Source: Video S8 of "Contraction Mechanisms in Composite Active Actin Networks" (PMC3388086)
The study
The authors mix purified actin, myosin-II motor filaments and crosslinking proteins in vitro (no cells) and compare how the type of crosslinker affects the network. Fascin bundles actin filaments in parallel (polar); cortexillin-I crosslinks them in an apolar way.

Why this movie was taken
Most droplet experiments used 10 µM actin; this one tests a lower concentration, 7.5 µM actin, with 1 µM fascin and 0.1 µM myosin-II, ATP kept constant. Rabbit muscle actin and myosin and recombinant human fascin are used. Actin filaments are labelled with Alexa Fluor 488-phalloidin, so brightness reports filamentous actin (shown in grey). A 1.5 µL droplet sits in dodecane oil and is imaged by widefield fluorescence with a 10× objective. Single panel; methods give 1.19 s per frame; the printed clock, presumably min:s, reads 04:14 in the last frame. Its zero point is not stated for this movie. Scale bar 500 µm. The opening frame is a title card over a false-colour droplet image; those colours are not explained.

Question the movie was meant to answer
How does the actin in an active fascin network behave over time at this lower actin concentration?

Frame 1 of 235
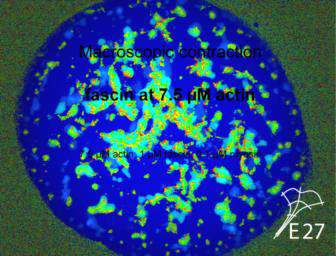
The system is a stripped-down contractile cortex: actin filaments, fascin and myosin-II in a cell-free droplet under oil. Fascin packs filaments into stiff bundles whose filaments all point the same way. Myosin-II assembles into bipolar filaments that use ATP to walk toward actin's barbed ends. Inside a polar bundle the motors mostly travel along the track, but where they bridge bundles of opposing orientation they can slide them past each other and pull them together. For that pull to spread across a droplet more than a millimetre wide, the bundles must stay linked, yet their links must give enough to allow rearrangement; in earlier fascin networks, myosin could force fascin crosslinks to unbind [PMC3162599]. Lowering actin to 7.5 µM probably thins this mesh, so the test is whether the network contracts as one body, breaks into local clusters, or keeps remodelling.

This opening image is a title card, so it cannot be taken as the starting state. It shows discrete clumps, with a larger branched assembly near the middle and small, apparently isolated foci toward the rim, which fits a coarsened, partly connected network. The colours should not be read as actin density. The title image of the same paper's 10 µM fascin droplet largely follows when each place was brightest, and this one may be coded in a similar way. The title announces macroscopic contraction, but no movement can be judged yet.

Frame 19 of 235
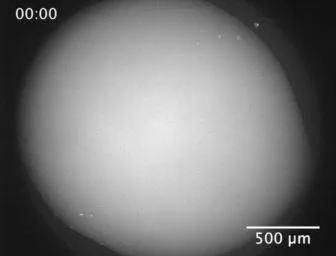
The recorded experiment starts here at clock 00:00, with actin still spread through the whole droplet and no visible sign that myosin has gathered it. The phalloidin signal is smooth across roughly 1.5 mm, about the diameter of a 1.5 µL sphere, with none of the clumps or branches shown on the title card. Its gradual rise toward the middle is probably just the greater depth of the rounded droplet in widefield, not actin drawn inward.

Smooth does not mean unstructured. Filaments are probably growing, and fascin may already be zipping them into bundles too thin and crowded to resolve at 10×. Motors may also be pulling locally, but without bundles linked over long distances their forces would stay local and largely cancel. Because the clock's zero is unstated, the time since mixing is unknown. This frame sets the baseline: any coarse pattern seen later must form from this even distribution, and the title card's clumped pattern does not represent this starting state.

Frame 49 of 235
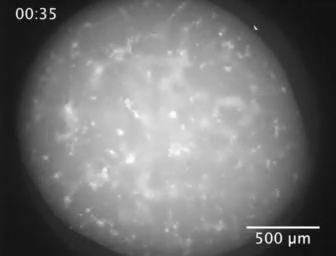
Myosin has probably begun pulling the actin together, but in many places at once rather than as one body. The phalloidin signal stays smooth until about 00:17, when the first faint graininess appears. Actin foci then emerge across the droplet by 00:23 and grow into bright clumps and short chains by 00:35. The total signal does not rise meanwhile, which suggests existing filaments are being gathered locally. The slight dimming between clumps is weaker evidence, because the signal was already fading before any foci appeared, probably by bleaching.

The lag followed by an abrupt onset suggests a threshold: fascin bundles probably had to become long and linked enough for motors to draw neighbours in. In the same paper's droplet with motors but no crosslinker, actin stays smooth for more than two minutes, so motors alone do not make these clumps. Fascin bundling alone could coarsen actin, but bundles diffuse slowly, so gathering over tens of micrometres within seconds favours motor pulling. Myosin is unlabelled, so this remains inference.

Neighbouring foci are now joining into irregular clusters, yet the actin-filled region has not clearly drawn in from the rim. Connections therefore seem mostly short-range so far. The haze between clumps may be unincorporated filaments or out-of-focus clusters.

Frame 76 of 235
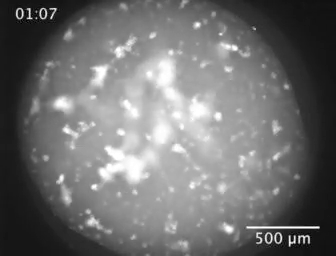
The central actin network is now contracting over more than a hundred micrometres, while many outlying clusters contract almost in place. Hazy clusters from below, beside and to the right of the centre travel roughly 100-150 µm inward and gather into large aggregates. The right-hand one covers most of its distance by about 01:00, but the lower one speeds up after 01:00 and reaches about 9 µm per second. Bundles in the middle must therefore be linked further than the short-range connections I suggested earlier. Motor-driven shortening at many linked sites in series probably adds up to this long-range movement. Above the centre, a ringlike cluster moves inward and its opening becomes hidden as the structure blurs, so closure cannot be judged.

Many small, sharp foci, especially near the rim, barely move. They probably sit at the droplet surface, stuck or cut off from the moving network, whereas the blurred clusters lie at another depth. Near 01:01 a blurred mass parts from a sharp central focus; either a link broke or two layers that had overlapped separated. The haze keeps dimming but persists, so actin is still incompletely gathered.

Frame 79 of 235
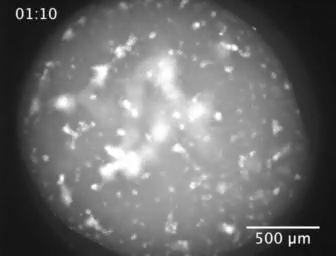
The deeper, blurred part of the central network is still contracting, while the sharp foci besides and over it stay put. The large lower aggregate shifts roughly 30 µm toward the droplet centre in about 3 s, keeping the pace it had gained, and its two arms hardly move, so its main body draws up into the notch between them. A small sharp focus at its lower edge is left behind. This supports the idea that many foci are stuck or disconnected, probably in another layer, because flow of the fluid alone would be expected to carry loose clumps along.

Above the centre, a separate blurred clump becomes continuous with the larger mass next to it, probably as motors shorten the bundles linking them, though overlap in depth could look the same. The central and right-hand masses shift only slightly. Pulling is therefore uneven: some links still transmit motor force, while rim clusters, with almost no visible movement, seem to lie outside that connected network.

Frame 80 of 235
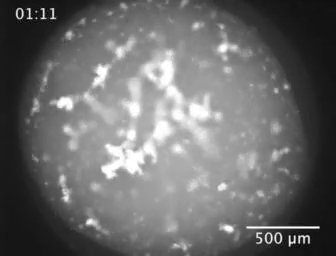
The actin network probably did not rearrange in this one-second step; the focal plane jumped, because sharp and blurred structures swap across the whole droplet while the main aggregates keep their positions. The deeper network now shows its architecture: actin clumps joined by thick struts, forming an almost continuous path of roughly 600-700 µm from the ring above the centre to the branched lower aggregate. Such links give motor forces a physical route between clumps and explain the long-range contraction seen earlier. Thin strands also join several left-hand clusters, so some that seemed isolated are connected. Part of the former haze was out-of-focus struts.

Many small foci over the middle blur or vanish, while other foci sharpen near the rim. This fits clusters lining the curved droplet surface, separate in depth from the contracting interior.

The ring above the centre is open, so the actin there has not collapsed into a solid clump.

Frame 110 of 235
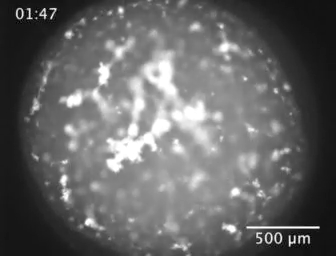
The linked interior network keeps contracting, but it slows sharply, as if motor pulling is nearing balance with the resistance of its bundles and attachments. The lower aggregate moves about 40-50 µm toward the network's middle by roughly 01:23, then only 10-20 µm more by 01:47. The clump at the left end of the side chain follows a similar slowing course, moving about 40-45 µm inward as the chain's thin strands stay continuous. This supports real mechanical coupling, although the chain's upper clump hardly moves.

The thick struts persist and the ring stays open, so the network tightens without collapsing into one body. With ATP held constant, fuel shortage is a less likely cause than bundle stiffness, anchorage or motors running out of opposing filaments to slide.

One bright lower-right focus moves about 80 µm outward, also mostly early, so contraction is not directed only at the droplet centre; another local network or fluid flow could be carrying it. Haze dims as blurred spots stand out, suggesting continued local gathering, though bleaching or focus drift may contribute.

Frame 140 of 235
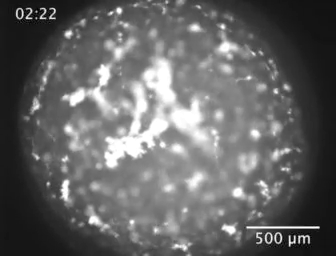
The interior actin network is now tightening locally rather than drawing in from afar, so most motor work probably goes into shortening and thickening the existing bundles. The beaded strut above the lower aggregate shortens until its last bead merges with it, while that aggregate's main body advances only about 20-30 µm. Two clumps right of centre fuse, and the ring's opening narrows without closing. The strands joining the left-hand clumps persist, so the links survive although long-range shortening has nearly stalled.

A sharp focus leaves a blurred clump and travels roughly 90 µm toward the lower aggregate, fastest around 02:00-02:10. Because the clump stays behind, a hidden bundle is a likelier pull than bulk flow. This weakens my view that the small sharp foci are mostly stuck.

Fine threads and beaded rows also emerge among outer foci, probably as fascin bundles are gathered or pulled taut, although drifting into focus could also reveal them. The haze keeps fading, through continued gathering or bleaching.

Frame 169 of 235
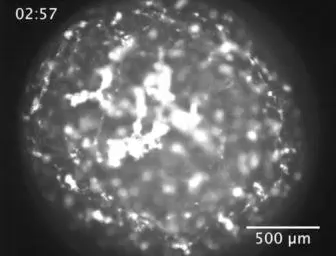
Contraction is now reaching part of the droplet's periphery, beginning at the lower left, while the central actin network has nearly stalled. A cluster at the lower-left rim swings round and moves about 60 µm inward, speeding up after about 02:40, and clusters along the lower rim follow by roughly 30 µm. Most of the left, right and upper-right rim barely shifts, so simple shrinkage of the droplet or uniform flow is unlikely. Motors are probably shortening fascin bundles that join neighbouring rim clusters, whose foci increasingly line up in beaded arcs. The rim clusters therefore seem to form contracting networks of their own.

At the centre, the struts and ring persist, and the lower aggregate's outer end compacts by only about 25-30 µm. To the right, a U-shaped cluster becomes two separate clumps, perhaps because their weak link broke. A thin strand between the left chain and the clumps below it becomes visible from about 02:40, possibly pulled taut. Fresh sharp detail at 02:57 probably owes much to a focus shift, not sudden bundling.

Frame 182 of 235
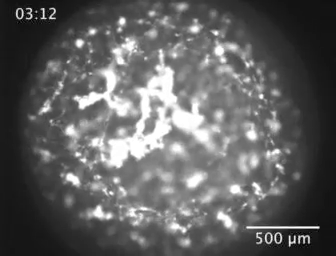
The actin around much of the droplet's edge is now contracting inward together in a second wave, and the left side chain moves with it. From about 03:00, the chain shifts roughly 30-45 µm toward the centre, its left end furthest. An upper-left focus travels about 75 µm, clusters of the left beaded strand move about 55-75 µm, and the upper-right and right rim moves about 30-40 µm. The bottommost cluster, which barely moved before, advances roughly 90 µm. Many blurred foci inside the right half stay still, so these rim clusters probably form a linked network at another depth that motors are shortening; bulk flow is less likely. The same paper describes multiple contraction waves in fascin droplets at 10 µM actin. Refocusing on a curved surface could reveal foci nearer the centre, but several of these can be followed continuously.

Contraction also strains links: the left beaded strand parts from a fuzzy clump that stays behind. The thin strand below the side chain stays straight, consistent with tension. Centrally, the left strut tilts inward and joins the still-open ring, while the lower aggregate advances only about 10-15 µm.

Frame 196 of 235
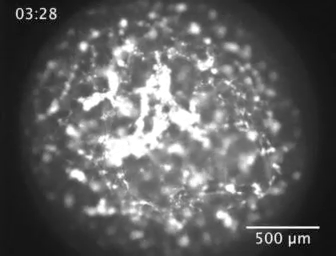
The peripheral actin network keeps drawing inward, though more slowly overall, with its fastest movement now at the upper right, while the central network mainly consolidates. The upper-right rim cluster moves about 90 µm inward, mostly by 03:20, and folds into a curved clump. A beaded arc below it shifts roughly 30-40 µm. The left beaded strand and lower-left cluster advance about 45 µm. Neighbouring foci moving in concert support motor-driven shortening of linked bundles.

Toward the lower right, a fine, straight thread now reaches a bright rim focus, possibly a fascin bundle under tension. Below the left side chain, a lacy knot appears around 03:20 while the thin strand there fades; the strand may be slackening or being gathered, or focus may have changed. Centrally, the lobes of the lower aggregate become nearly continuous as the notch between them fills. The two right-hand clumps appear joined again after an apparent late focus change, which weakens my suggestion that their link broke.

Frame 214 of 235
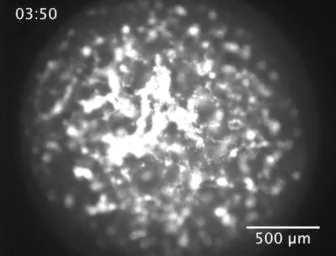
The lower-right actin network is still contracting inward, while the centre and left side chain have slowed to small movements, so motor work is now mostly regional. A lower-right interior clump travels about 80-95 µm toward the central network, fastest in the first several seconds, and parts from a blurred tail that stays behind. Two rim foci below it follow together by about 50-65 µm, consistent with shared bundles. A small ringlike cluster on the right moves about 40 µm and stalls near 03:39, while a bright focus just below it shifts less than 20 µm; such unequal motion argues against bulk flow. Upper-left and lower-left foci advance about 35 µm, the left beaded strand about 25 µm and the side chain's left end only 10-15 µm.

The central network tightens rather than travels. The gap between its two struts narrows from roughly 55-60 µm to about 40 µm, and the opening of the ring above nearly fills, although saturation may hide the last of it. From about 03:43, a fine thread extends rightward from the central network's right arm. It could be a fascin bundle coupling centre to periphery, but because the interior sharpens as lower threads blur, a focus shift may simply have revealed it.

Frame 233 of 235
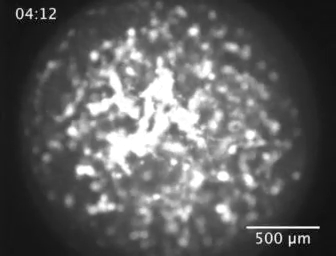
The left-hand actin network speeds up again while most of the rim has come to rest. The beaded strand near the left edge moves about 65-70 µm toward the centre at roughly 3 µm per second, more than twice its previous pace, and shortens as it goes. The side chain's left end advances about 35-40 µm, further than its inner end at about 25 µm, so the chain compacts as well as travels. Upper-left foci shift about 30-45 µm in a similar direction. A bright focus just below the strand hardly moves, which argues against bulk flow and favours motors shortening linked fascin bundles, probably in a separate layer.

On the right, a few interior foci move about 40 µm, while many rim clusters stay still. The central struts keep their shape and spacing. Small foci at the lower aggregate's tip become a continuous tail, possibly gathered into a bundle, though softening interior detail suggests a focus change. Contraction therefore continues regionally without merging the network into one mass.

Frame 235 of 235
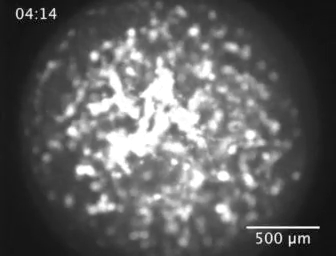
The actin network does not visibly rearrange in these last two seconds: the central struts, the compact mass above them, the side chain and outlying clusters all keep their shapes and links. This does not show that the motors have stopped. At the left strand's recent pace of about 3 µm per second, it would advance less than 10 µm, close to the limit of what can be followed here.

The movie therefore ends with contraction incomplete. At 7.5 µM actin, the fascin network still contracted over distances of 100 µm or more, fastest near the centre in the first minute or so and later in a second wave near the rim, yet many foci remain scattered across the droplet. Probably myosin-II could pull wherever fascin bundles were linked, but those links were too patchy, or the compacted bundles too stiff, to draw everything into one mass. In the same paper's droplet with 10 µM actin and the same fascin and myosin, the network pulls off the rim as one coherent body, which fits the idea that lower actin leaves the mesh less connected. One droplet at each concentration cannot prove it.

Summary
In this cell-free droplet, fascin bundles actin into polar bundles, and myosin-II probably slides and draws linked bundles together; phalloidin reports only the actin. Actin starts smooth (00:00), turns grainy at about 00:17 and gathers into foci and short chains by 00:35. By 01:07 central clusters have travelled roughly 100-150 µm and gathered into large aggregates, while the rim barely moves. The interior then slows from about 01:23, although its thick struts keep clumps connected. A second wave of inward movement begins at the lower-left rim around 02:40, involves most of the rim by 03:12 and has largely faded by 03:50. The left side chain joins it and ends roughly 120 µm further inward than at 02:22. Late pulling is regional, with uneven motion that argues against simple bulk flow.

The central network also tightens late. From 03:28 to 03:50 the gap between its struts narrows by about a third and the ring's opening nearly fills, though saturation may hide a remaining hole. The title card's layout matches the final frames best, so it mainly reflects this droplet's late state, but its colours are unexplained and may encode time.

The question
The movie answers this partly. At 7.5 µM actin, the active fascin network coarsens from a smooth distribution (frame 19) into many foci (frame 49), then its centre contracts over 100 µm or more (frame 76). It later tightens locally (frame 140) and draws in regionally, mostly from the rim (frames 169-233). It does not become one mass: frame 235 still shows a branched central assembly surrounded by scattered clusters. Thus macroscopic contraction occurs, but incompletely within 04:14. In the same paper's fascin movie at 10 µM actin, the network instead leaves the rim as one coherent, finely textured body and shrinks to about half its diameter by 02:15. A droplet with motors but no crosslinker stays smooth. Lower actin therefore goes with lost coherence, probably through poorer connectivity, but one droplet each cannot establish the cause. Focus changes, saturation and unlabelled myosin also limit measurements of distance, density and motor action.

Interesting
First, contraction comes in two waves, at the centre first and at the rim about a minute and a half later. Connectivity might mature more slowly near the oil, or surface attachments might yield late. I am fairly sure of the order, less so of the cause, because focus shifts expose different layers. Fast volumetric imaging, with altered surfactant or droplet size, would test this.

Second, the central network slows while thick struts remain. Bundle stiffness or polarity sorting might leave motors little opposing actin to slide. The slowdown is clear; the mechanism is a guess. Labelled myosin, laser cutting of struts to look for recoil, and fascin titration could separate lost force from balanced tension.

Third, neighbouring clusters move unequally, and some clumps apparently separate. Patchy links might break and divide the network into regions; in related networks myosin can force fascin links to unbind [PMC3162599]. I am fairly sure of the unequal motion but unsure of breakage, since overlapping layers can mimic it. Three-dimensional tracking with labelled fascin would test this.

